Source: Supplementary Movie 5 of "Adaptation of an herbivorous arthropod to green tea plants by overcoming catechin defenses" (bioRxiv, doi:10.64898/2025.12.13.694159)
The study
The authors compare three mite populations, tea-adapted and non-adapted Kanzawa spider mites (Tetranychus kanzawai) and two-spotted spider mites (T. urticae), in their behaviour, survival and gene expression on tea leaves or with tea catechins.

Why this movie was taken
It is one of nine walking tests (three populations; solvent control, catechins or fenpropathrin). Here one newly moulted adult female of the non-adapted population, collected in an apple orchard, is on a 9.0 × 9.0 mm glass plate. One half (4.5 × 9.0 mm) is coated with 10% catechin mixture (EGCg, EGC, ECg, EC) in solvent; the other half has solvent only (methanol, 0.1% Tween 20, 0.1% brilliant blue FCF dye). The text does not say which side is treated; the right half looks greener. The dark blue corners are not explained. The pink-red line is the tracked path; the ringed dot is probably the tracker's current position. Filmed through a stereomicroscope for 10 min, shown at 32×; about 2.1 s per distinct frame. No clock or scale bar.

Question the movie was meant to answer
How does the mite distribute its walking between the two halves of the plate?

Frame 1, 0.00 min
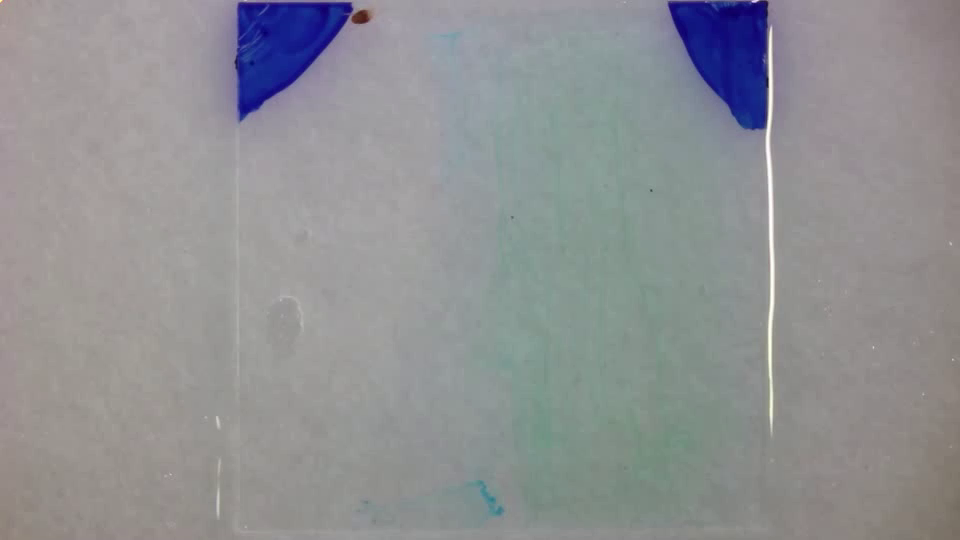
The system is a single newly moulted female Kanzawa spider mite choosing where to walk on glass, with no leaf to feed on. Spider mites have only simple eyes and probably explore largely by touch and taste, with sensilla on the front leg tips and palps; the related T. urticae has a massively expanded family of gustatory receptor genes (PMC6175461). Catechins are barely volatile polyphenols, so she probably has to touch the residue, or taste it with her mouthparts, to detect it. Contact could then make her turn back, speed up or stop. This female comes from an apple-orchard population not adapted to tea, so the test asks whether the coating alone shifts her walking between the halves. Edge-following or chance could also bias a single path.

She is at the start of the trial: the small, dark oval body (about 0.34 mm long) at the plate margin, beside one marked corner, is almost certainly the mite, and no track has been drawn yet. She sits on the less tinted half, so her first position reflects placement rather than preference. The other half carries a stronger, streaky tint, with a fainter fringe reaching about 1 mm onto her side. That strong tint probably marks the catechins: it recurs on the same half in Supplementary Movie 2 (by order, tea-adapted mites with catechins) and is absent from Movies 1, 4 and 6 (by order, two solvent controls and a fenpropathrin test). Movie 8, by order a third catechin plate, lacks it, so this stays an inference. One still cannot show whether she is already walking.

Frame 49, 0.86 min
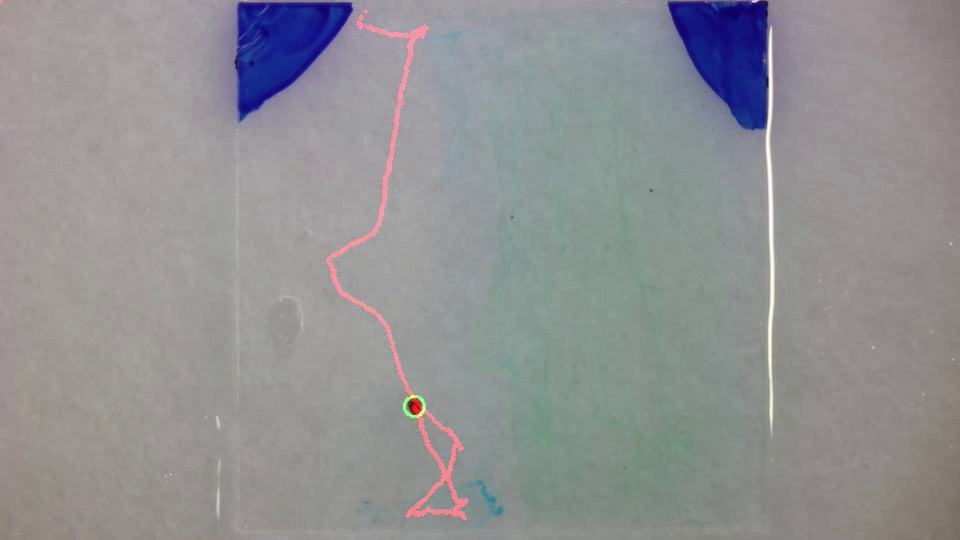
The female is exploring actively but has stayed entirely on the less tinted half, covering roughly 14 mm in 0.86 min, or about 0.3 mm/s. The tracker follows the dark body seen at the start, confirming it as the mite. She walked briefly along the starting edge, turned back, crossed to the opposite edge and was doubling back by the end. Three times she headed toward the middle, and each time the track ends in a sharp turn or small hook before the strong tint.

These turns fit contact avoidance: her front legs reach ahead of her body, and two turns lie beside dye smears, so she may have tapped residue and swung away. Her body never entered the stronger tint, and leg contact is not resolved, so chemosensory rejection remains a guess. The plate edges could explain some turns, but the second one happened away from any edge. Three turns on one side hint at avoidance of the tinted half without establishing it.

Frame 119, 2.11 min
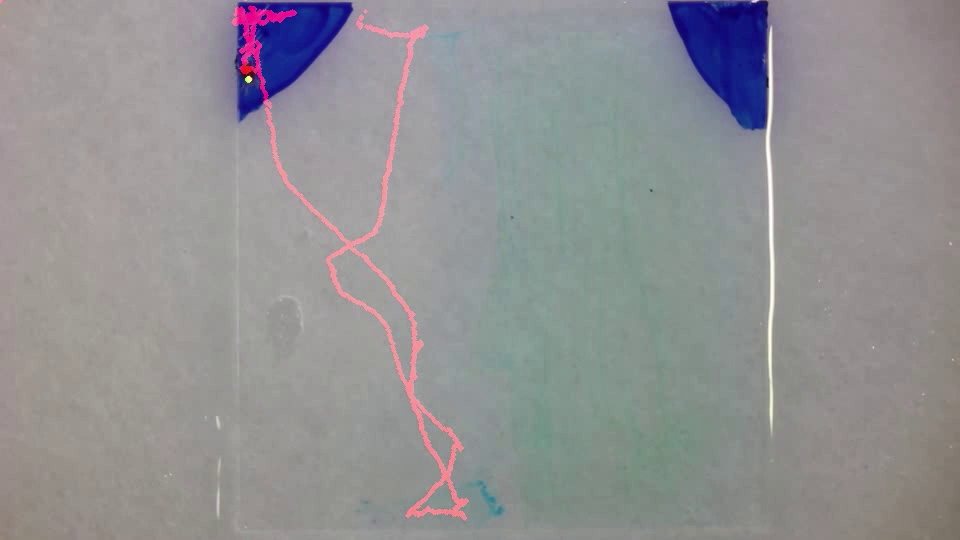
The female shifts from crossing the plate to staying in one small area, all on the less tinted half. She first continued back across it, about 7.5 mm in 25 s: slowly at first, then in a run near 0.5 mm/s that carried her into the outer corner. One tiny spur points toward the middle, but it is too small to count as another turn-away. By 1.27 min she had reached the outer marked corner, and for the next 50 s she moved back and forth within about 1 mm of the two edges.

In a corner, her legs probably meet an edge whichever way she turns, which would favour edge-following, repeated turning and pauses. The corner material itself might also hold her by texture or chemistry. Her dark body is hard to separate from this dark patch, so some of the dense scribble may be tracking error. This stay adds time on the less tinted half, but she did not approach the stronger tint again, so it adds little evidence for catechin avoidance.

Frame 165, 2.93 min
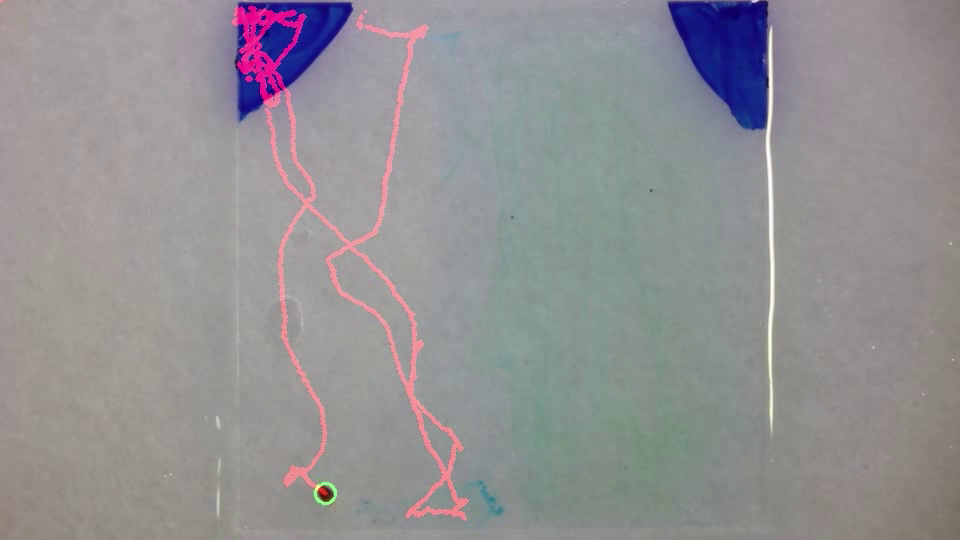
The female breaks off her stay in the corner and resumes long-range walking, still wholly on the less tinted half. She kept turning within the marked patch until after 2.52 min, for roughly 80 s in all, then left with the patch offering no obvious barrier. She covered the next 7.5 mm in about 16 s, near 0.45 mm/s and about as fast as the quickest stretches of her earlier crossings. So the long corner stay had not exhausted her. This switch from local turning to a fast run could be a renewed search for food or a way out, though its trigger is not visible.

Her new path ran beside her old one, then bent sharply outward and crossed it. In T. urticae, walking mites lay silk continuously and migrating females can follow it (PMC3077419), so contact with her own thread might have influenced her steering, but no silk is resolved. Near the far edge she made another small hook, now about 3 mm or more from the midline. Such turns therefore also occur far from the strong tint, which weakens the earlier case for contact avoidance.

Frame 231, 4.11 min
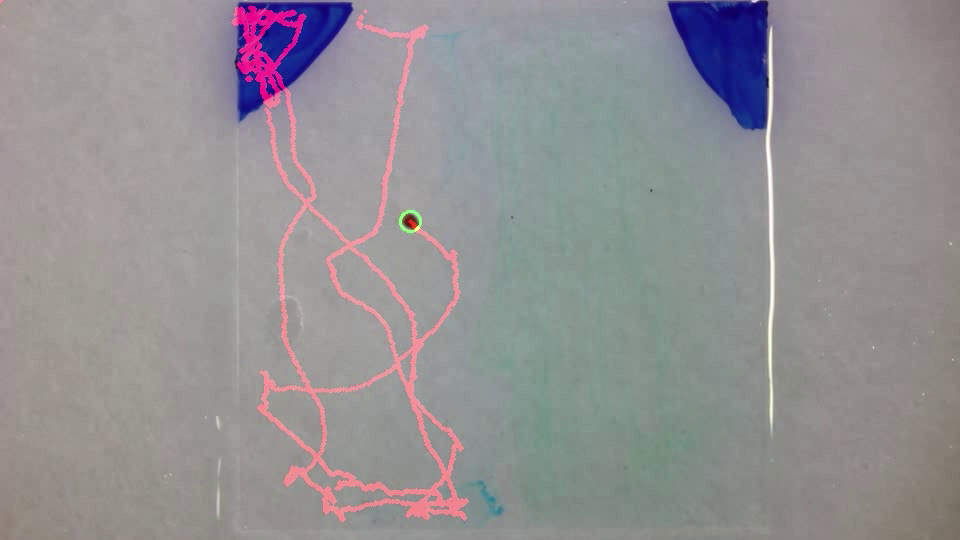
The female first walks slowly and locally, then returns to a fast run, and her body still never enters the stronger tint. She followed the far edge toward the middle, hovered around an old turning point for about 12 s, and doubled back beside her outbound path. Revisited silk or edge contact might explain this, but neither is resolved. She averaged only about 0.1–0.2 mm/s until nearly 3.9 min, then covered roughly 5.5 mm in 12 s after turning near the outer edge.

That run is the more telling part. On open glass, away from any edge, she curved alongside the tinted half, then turned sharply away, coming no closer than about 0.8 mm to the midline. Two earlier approaches stopped at almost the same distance, so this repetition revives the case for avoidance that the distant hook had weakened. Her front legs may be touching thin residue ahead of the strong tint, but that contact is a guess, and the treated side remains unstated.

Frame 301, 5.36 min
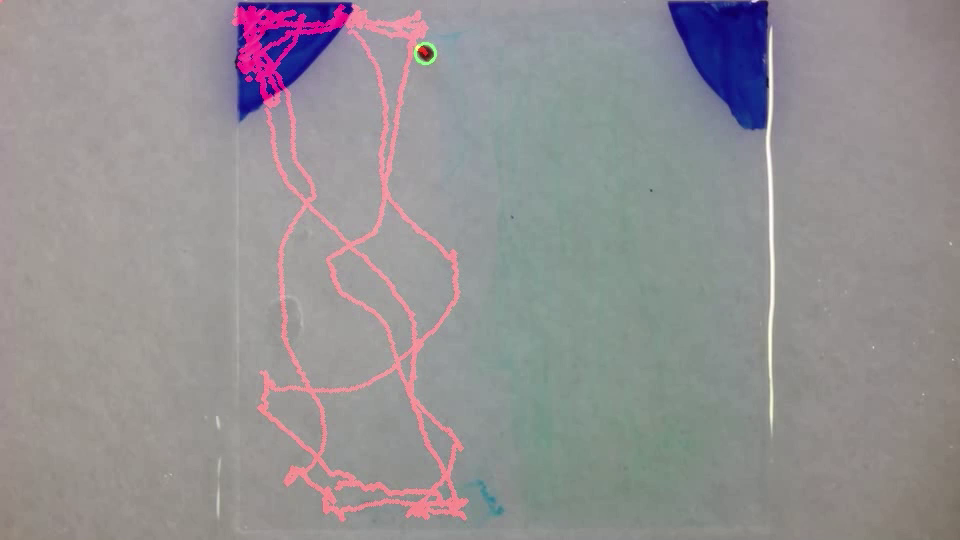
The female runs back to the starting edge, revisits the marked corner, then slows to local searching, all still on the less tinted half. She first covered about 4 mm in 10–13 s, running close beside her first outbound path for part of the way. Following her own silk could produce that overlap, but so could chance, and no silk is resolved.

She left the corner within about 30 s, against roughly 80 s before, so it attracts repeat visits without trapping her. She then followed the starting edge toward the middle and stopped where she had made her first turn, standing almost still for about 10 s from 5.05 min before shifting around and stepping inward from the edge.

This spot lies about 1.5 mm short of the midline, just before a faint dye smear, and she ended about 1.3 mm short. A halt there fits sampling of residue by legs or mouthparts, but edge contact, grooming or rest could also explain it. Her return shows that the earlier turn did not make her avoid this place lastingly.

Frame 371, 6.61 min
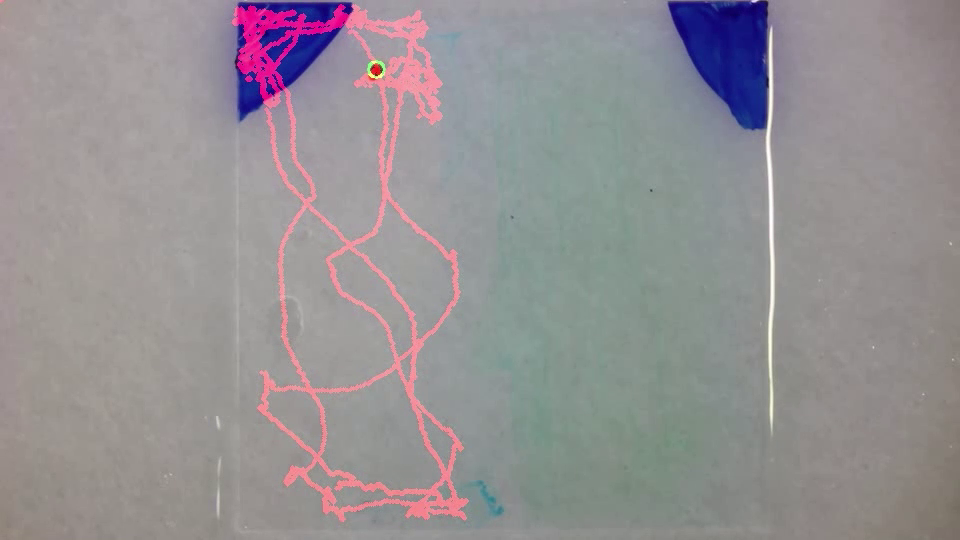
The female swaps long-range walking for slow, looping local search on open glass, still wholly on the less tinted half. For 75 s she stayed within about 1.5 mm, although her looping path adds up to about 7 mm, or near 0.1 mm/s, far below her earlier fast runs. She shuttled sideways: three times toward the midline, near 5.4, 5.9 and 6.3 min, and each time back outward, the last time across her old paths.

Most of this happened 1–2 mm from the nearest edge, so edge contact, which I offered for her slowing here, now explains less. Her inward trips all ended about 1.1–1.2 mm short of the midline, where the faint tint bordering the stronger coating begins. Repeated tasting of thin residue, followed by withdrawal, would produce this pattern. But she stayed nearby rather than fleeing, so any repellent effect here looks weak or very local. Her own silk, grooming pauses or a general drop in activity could also hold her here; none is resolved.

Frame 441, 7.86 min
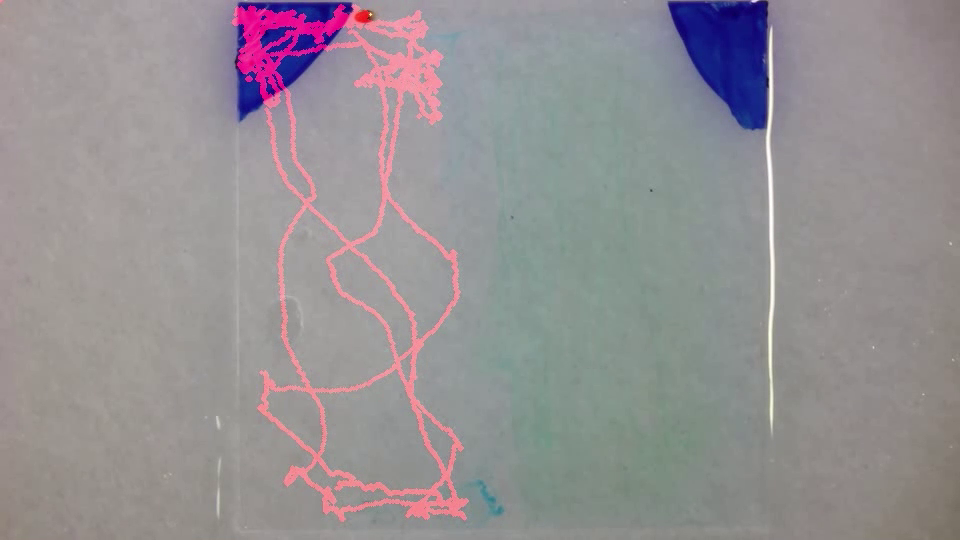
The female makes one more approach to the faint tint, then gives up her local search and returns to the marked corner, still walking only on the less tinted half. By 6.71 min she had moved about 1.1 mm inward, to about 1.1 mm short of the midline, and turned back at once. This fourth reversal at nearly the same distance, on open glass, adds to the case for sensing something at the edge of the residue, though a boundary she can feel, rather than a repellent, would do the same.

She then drifted outward and finished with a brief dash across the patch, about 1.9 mm in 3 s, so she can still move fast. From 7.02 min she was on the patch for a third bout. Between about 7.34 and 7.66 min she stood still for about 20 s at its inner margin, her body on the patch and her front end facing the open glass, before leaving along the starting edge at about 7.75 min. Rest, grooming or sampling could all explain the halt.

She ends about 2.4 mm from the midline. Repeated returns suggest that edges, patch material or her own silk draw her back. In T. urticae, silk has a retentive effect (PMC3077419), but none is resolved here. Leaving the faint tint for the corner fits mild avoidance, and a habitual corner route fits equally well.

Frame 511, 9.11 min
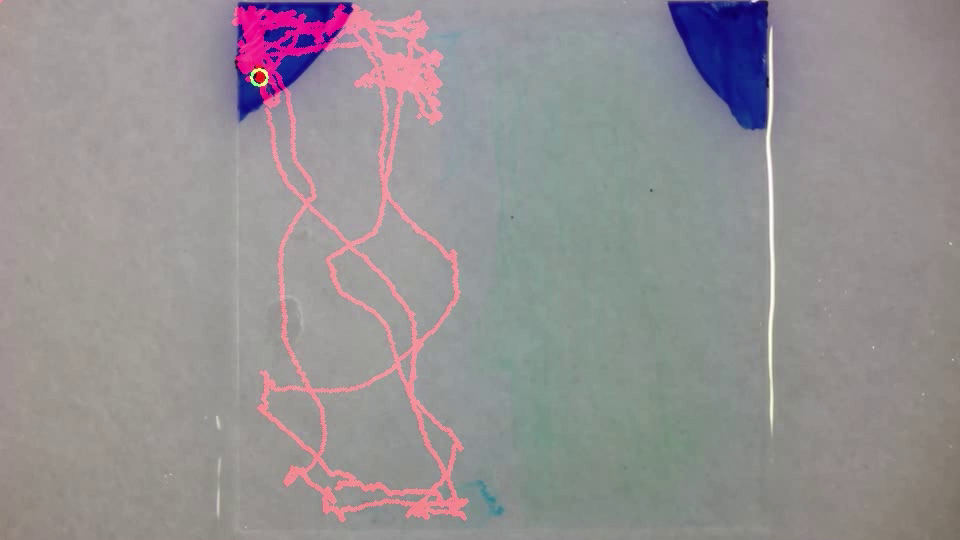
The female makes one short trip back to open glass, then settles into the marked corner for a fourth bout, with her whole path still on the less tinted half. She walked about 1.4 mm inward to her old local-search area in the first 10 s, lingered there for about 10 s, then returned to the starting edge. She turned back about 1.4 mm from the midline, short of the faint tint and inside ground she had already covered, so this reversal says little about catechin contact.

At about 8.33 min she dashed across the patch, roughly 1.8 mm in 4 s, retracing her previous entry, so her slow pace elsewhere is not an inability to run. She then stayed deep in the corner, moving up to about 1 mm along the outer edge. This shuttling between two familiar sites could reflect edge contact, her own silk or declining exploratory drive; none is resolved.

Her confinement over 9 min fits avoidance of the tinted half. Attachment to this corner could also limit crossings, but the solvent control of the same population (by order, Supplementary Movie 4) visited both marked corners and followed the edges, yet crossed the midline about a dozen times. Marks and edges therefore need not confine a mite to one half.

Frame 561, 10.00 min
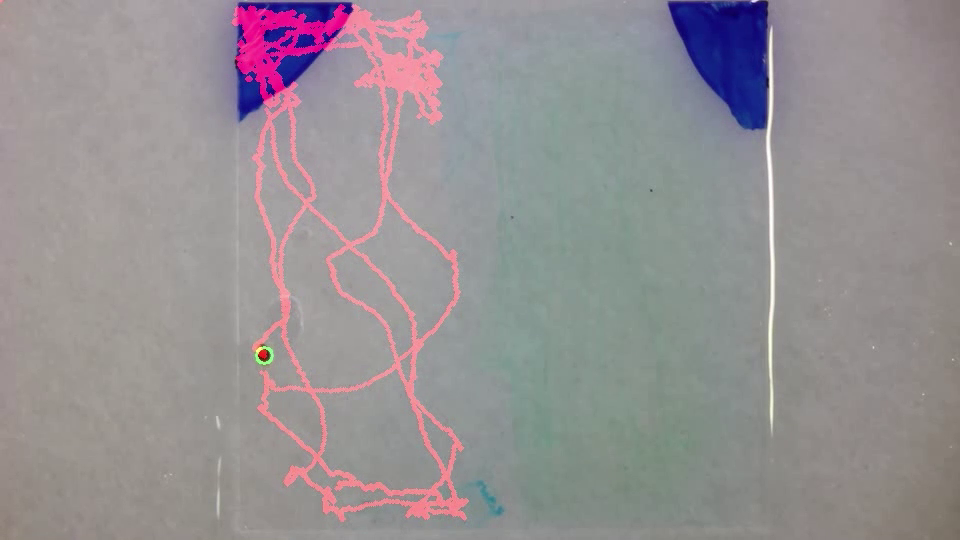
The female leaves the marked corner for a last time and walks along the outer side of the less tinted half, so she ends the 10 min without her body once entering the stronger tint. She lingered at the patch margin until about 9.4 min, then covered roughly 4.4 mm in 27 s. At 0.13–0.25 mm/s, this is slower than her early 0.3–0.55 mm/s runs, perhaps from fatigue, water loss or waning exploratory drive. She joined an earlier track for about 0.5 mm, possibly following her own silk, then turned outward and slowed to about 0.04 mm/s near the plate edge, 4 mm from the midline. That turn cannot be a response to the tinted half.

Overall, she spent all her walking on one half and came no closer than about 0.6 mm to the midline. Her legs may have met the faint tint there, but contact is not resolved. If the tinted half carries catechins, as the sibling plates suggest, this fits avoidance. The solvent control of her population (by order, Supplementary Movie 4) split its time almost evenly between the halves, so edge and corner habits alone do not readily explain such confinement. One female per treatment still leaves room for individual differences.

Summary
The system is one newly moulted, non-adapted female deciding where to walk on bare glass, probably guided by touch and taste, since catechins are barely volatile. She started at the plate margin on the less tinted half and stayed there for all 10 min.

By 0.86 min she had crossed the plate at about 0.3 mm/s on average, turning back from the middle. From 1.27 to about 2.6 min she shuttled in the outer marked corner, then ran again at about 0.5 mm/s. Near 4 min she curved alongside the tinted half on open glass and turned away. After a short corner visit she stood still for about 10 s near 5.1 min, then searched locally until about 6.9 min, four times moving inward to the edge of the faint tint and back. Two more corner bouts followed, from 7.02 and about 8.35 min, the first including a 20 s halt. She then walked slowly down the outer side until 10.00 min. Sustained fast exploration thus gave way to slower movement, with pauses and brief dashes, between a few familiar places.

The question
Her walking was completely one-sided: every tracked position lies on the less tinted half, and her closest approach was about 0.6 mm from the midline. The 2.11, 5.36, 7.86 and 10.00 min frames show this cumulatively.

The cause is inferred. The strong tint probably marks the catechins, because it recurs on the same half in Supplementary Movie 2 but not in Movies 1, 4 or 6; Movie 8 lacks it too, although its place in the series suggests catechins. The treatments of these movies are taken from their order. In Movie 4, the likely solvent control of her population, the female spent about half her time on each half and crossed about 12 times. In Movie 2, probably a tea-adapted female with catechins, the mite repeatedly entered the tinted half and spent about a third of her time there. In Movie 6, probably fenpropathrin, the mite also stayed on one half. Avoidance is therefore the natural reading, and corner or edge habits alone are a weaker one. But she started on the other half, and one female per treatment cannot exclude individual differences; replicates are needed.

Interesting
First, she reversed repeatedly about 0.6–1.2 mm short of the midline, before her body reached the strong tint. Several of these reversals lie where a faint tint begins. Her front legs may touch thin residue spread beyond the coating. Confidence is moderate for the pattern and low for the cause. Close-up filming of leg contacts, chemical mapping of residue and dye-only borders would test it.

Second, she returned to the same marked corner for four bouts, about 3.5 min in all. Control mites on similarly marked plates also visit corners and follow edges, so corner visits need no catechins, but she spent far more time in this one than the Movie 4 mite did. Edges, patch material or her own silk, which retains mites in T. urticae (PMC3077419), might hold her there. The returns are clear; the cause is unknown. Unmarked or rotated plates, and placing females at different starting points, would separate these.

Third, she walked about half as far in the second 5 min as in the first. The Movie 4 control slowed only slightly, but the tea-adapted solvent control (Movie 1, by order) also halved its walking, so slowing is not specific to catechins. Fatigue, water loss or fading exploratory drive may explain it. Confidence in the slowing is moderate, because corner tracking is less reliable. Speed over time on many solvent-only plates, at controlled humidity, would show whether catechins matter.

